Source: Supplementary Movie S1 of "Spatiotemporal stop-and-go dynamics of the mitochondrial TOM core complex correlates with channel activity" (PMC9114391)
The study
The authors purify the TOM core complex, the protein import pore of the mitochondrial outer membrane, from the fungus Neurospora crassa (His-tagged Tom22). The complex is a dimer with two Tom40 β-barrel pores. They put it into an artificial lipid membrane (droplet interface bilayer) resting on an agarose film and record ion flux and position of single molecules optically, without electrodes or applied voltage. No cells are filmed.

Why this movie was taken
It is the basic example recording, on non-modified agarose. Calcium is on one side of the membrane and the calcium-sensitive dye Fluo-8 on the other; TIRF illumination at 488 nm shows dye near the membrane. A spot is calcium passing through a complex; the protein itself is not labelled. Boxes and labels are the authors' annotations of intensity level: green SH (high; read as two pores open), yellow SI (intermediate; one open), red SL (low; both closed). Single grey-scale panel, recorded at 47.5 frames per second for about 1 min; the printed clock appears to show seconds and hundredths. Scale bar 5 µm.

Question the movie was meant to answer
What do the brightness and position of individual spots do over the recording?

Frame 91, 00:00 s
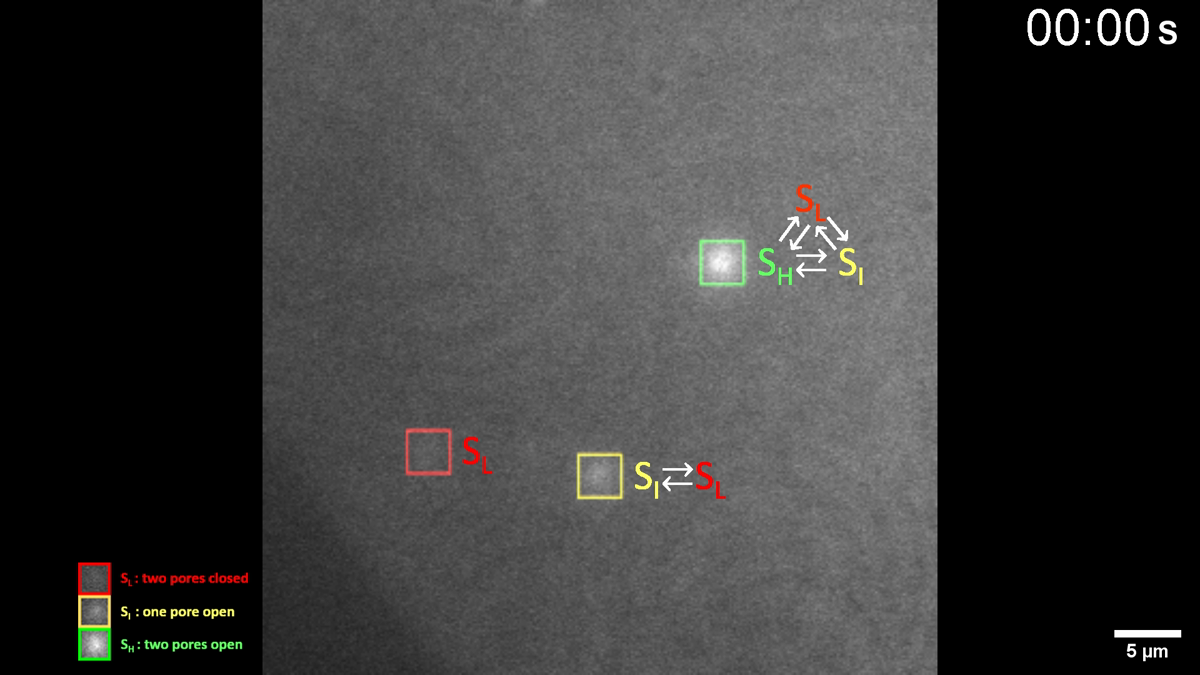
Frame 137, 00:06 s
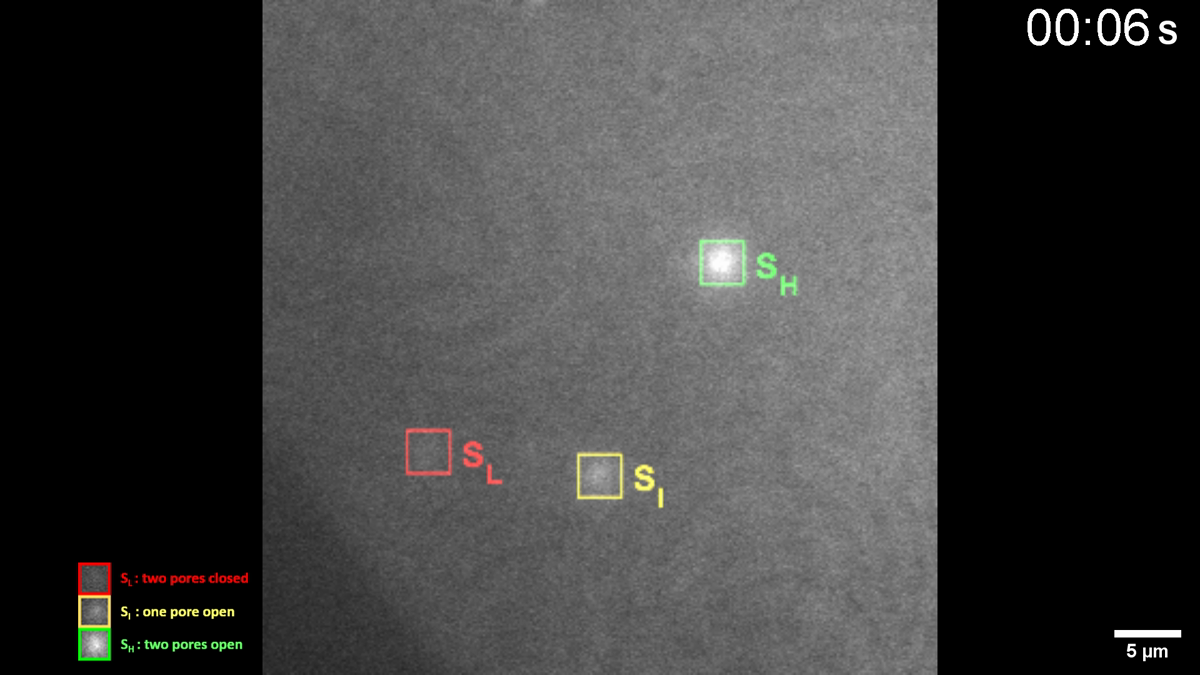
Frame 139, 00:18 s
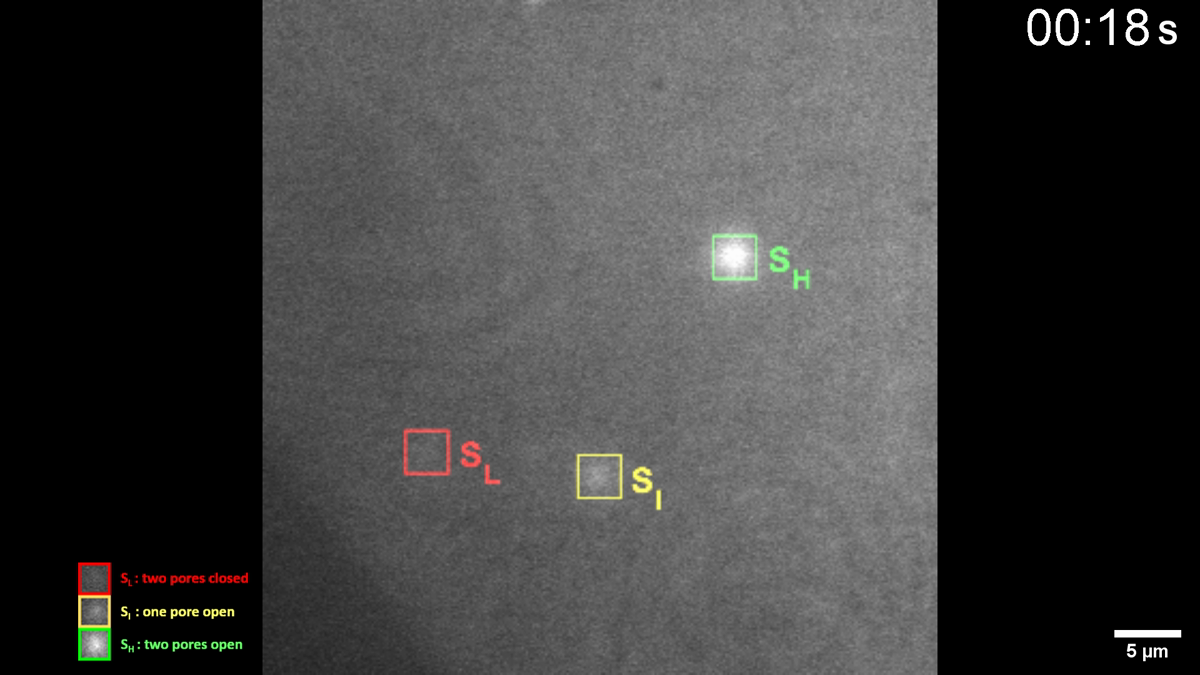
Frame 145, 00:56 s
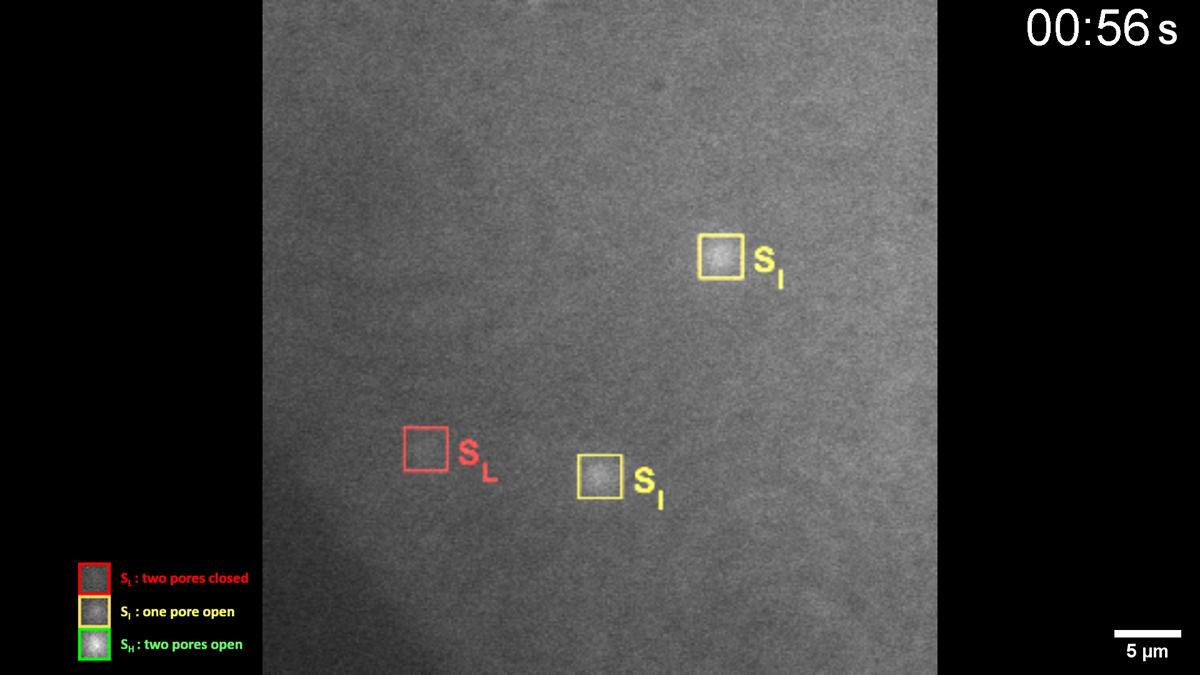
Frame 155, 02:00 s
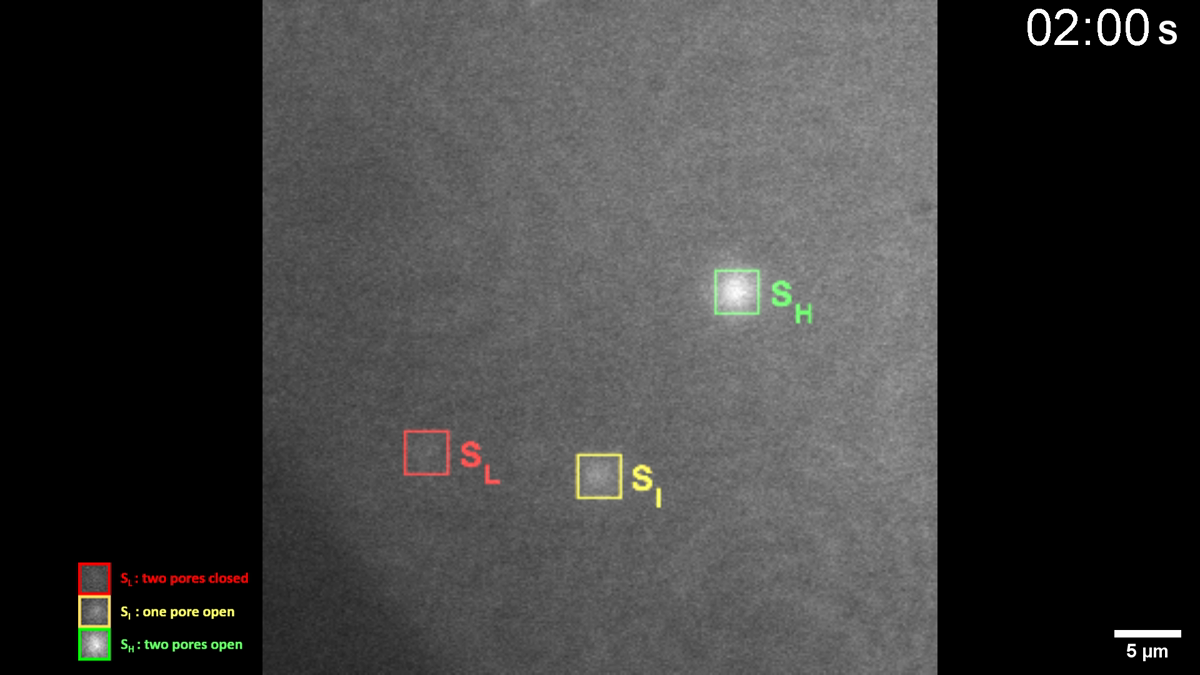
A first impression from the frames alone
A single TOM core complex loses calcium flux when it stops moving and regains it when it moves again, without applied voltage. Frames: the complex wanders for about 25 s, mostly at high flux. At 12:44-13:22 it falls to about half flux, stands still, then brightens and moves on, with both changes agreeing to within 0.2 s. At 24:44-24:57 it stops for good and drops to the intermediate level within the same window. The other complexes do not change at these times, so bleaching, focus or loss of the calcium gradient is unlikely. Inference: Tom40 gating is coupled to lateral mobility, probably because a protruding part such as Tom22 catches on the agarose. If general, this would be mechanical control of a β-barrel import pore. Only one switching molecule is seen, and sampled looks do not give the order of events.

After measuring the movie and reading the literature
Mitochondrial import pore dims when it stops moving
A single mitochondrial import complex drifting in an artificial membrane let about half as much calcium through at two of its three clear stops and stayed bright at the third; this loose stop-and-close link is what the source paper already reports.

The TOM core complex is the mitochondrial protein import gate, with two Tom40 pores. Calcium passing through a single complex lights up dye, so one spot reports flux and position. The first reader saw one complex lose about half its flux on stopping and regain it on moving.

What could not be tested comes first: which change leads, and whether Tom22 is the cause. The movie samples every 0.21 s and contains no Tom22 mutant.

The described events are real. I fitted the spot independently of the authors' boxes. Wandering and bright (about 82 grey levels), it moves a median 0.58 um per sample. At printed 12:44-13:22 it drops to 42 and stays within 0.1 um, then returns to 84 after a 0.62 um step. At 24:44-24:57 it drops from 82 to 41 and stays put. Neighbours and background hold steady. Localisation error and blur would bias the opposite way.

The counts narrow the claim. Of three clear stops, two were dim and one, about 0.8 s long, stayed bright, only 11% down. Of five dim episodes up to the lasting arrest, only two were clear stops. After that arrest, flux switched repeatedly with no movement. A circular-shift test gives p=0.019 from about four episodes. In this molecule the association is loose.

Movie S3 supports it: at intermediate level 156 of 171 steps were below 0.12 um, when bright 2 of 246, though moving complexes there also dip briefly. Tom40 alone never dimmed in eight tracks, but never stopped either. The better control is the paper's: trapped OmpF keeps its brightness.

The best explanation is transient anchoring to agarose, plausibly through Tom22, with closure of one or both pores. Tethering His-tagged Tom22 to Ni-NTA agarose yields intermediate and low levels. Against a strict rule stand my counts and the published continuously moving complexes at intermediate flux. Closure before stopping remains possible.

None of this is new. It is the source paper's title and conclusion, from 187 molecules. Figure 2c plots this same molecule; Figures 3, 4 and S3 plot stops against flux. The bright stop was raised in peer review, where the authors report a 13.4% drop. Later simulations build on the result.

The observation is confirmed, the strict wording is too strong, and the discovery is the authors'. I score it low.

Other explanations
1. Closure first, then stop. Order unresolved at 0.21 s; at the lasting arrest the still-bright spot was within about 0.15 um of the final site, slightly favouring stop first, but that is one event. About 22%.
2. Spontaneous gating with chance overlap. For: 1 of 3 stops bright, 3 of 5 dim episodes not clear stops. Against: S3 156 of 171 against 2 of 246, shift p=0.019. About 10%.
3. Agarose blocking calcium or moving the membrane in the evanescent field, without gating. Against: trapped OmpF keeps its brightness, several levels at one fixed site. About 5%.
4. Localisation or blur bias. Poor localisation adds apparent movement to dim spots and blur dims moving spots: both the wrong direction. Fits at half flux hold to about 0.5 px. The low state cannot be located, so no claim is made. About 2%.
5. Bleaching, focus or lost gradient. Against: steady neighbours and background, recovery within 0.21 s. About 1%.

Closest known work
PMC9114391 (opened): same finding, same molecule, same explanation, more molecules and controls. What differs here: independent refit of one molecule with event counts. PMC12648644 (opened at passages): 2025 simulations built on this result; restraining Tom22 favours a narrowed Tom40 pore; computation, not observation. It cites a 2023 JoVE methods paper by Wang and Nussberger (not opened). Nothing is left as new in the main claim.

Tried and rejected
Focus, bleaching, gradient loss. Duplicate frames. Localisation and blur bias. Order of stop and drop: not resolvable at 0.21 s. Strict one-to-one coupling: rejected, since 1 of 3 stops was bright and 3 of 5 dim episodes were not clear stops. S3 red boxes not used for mobility, since their positions are noise-limited. Three searches found no independent experimental report.

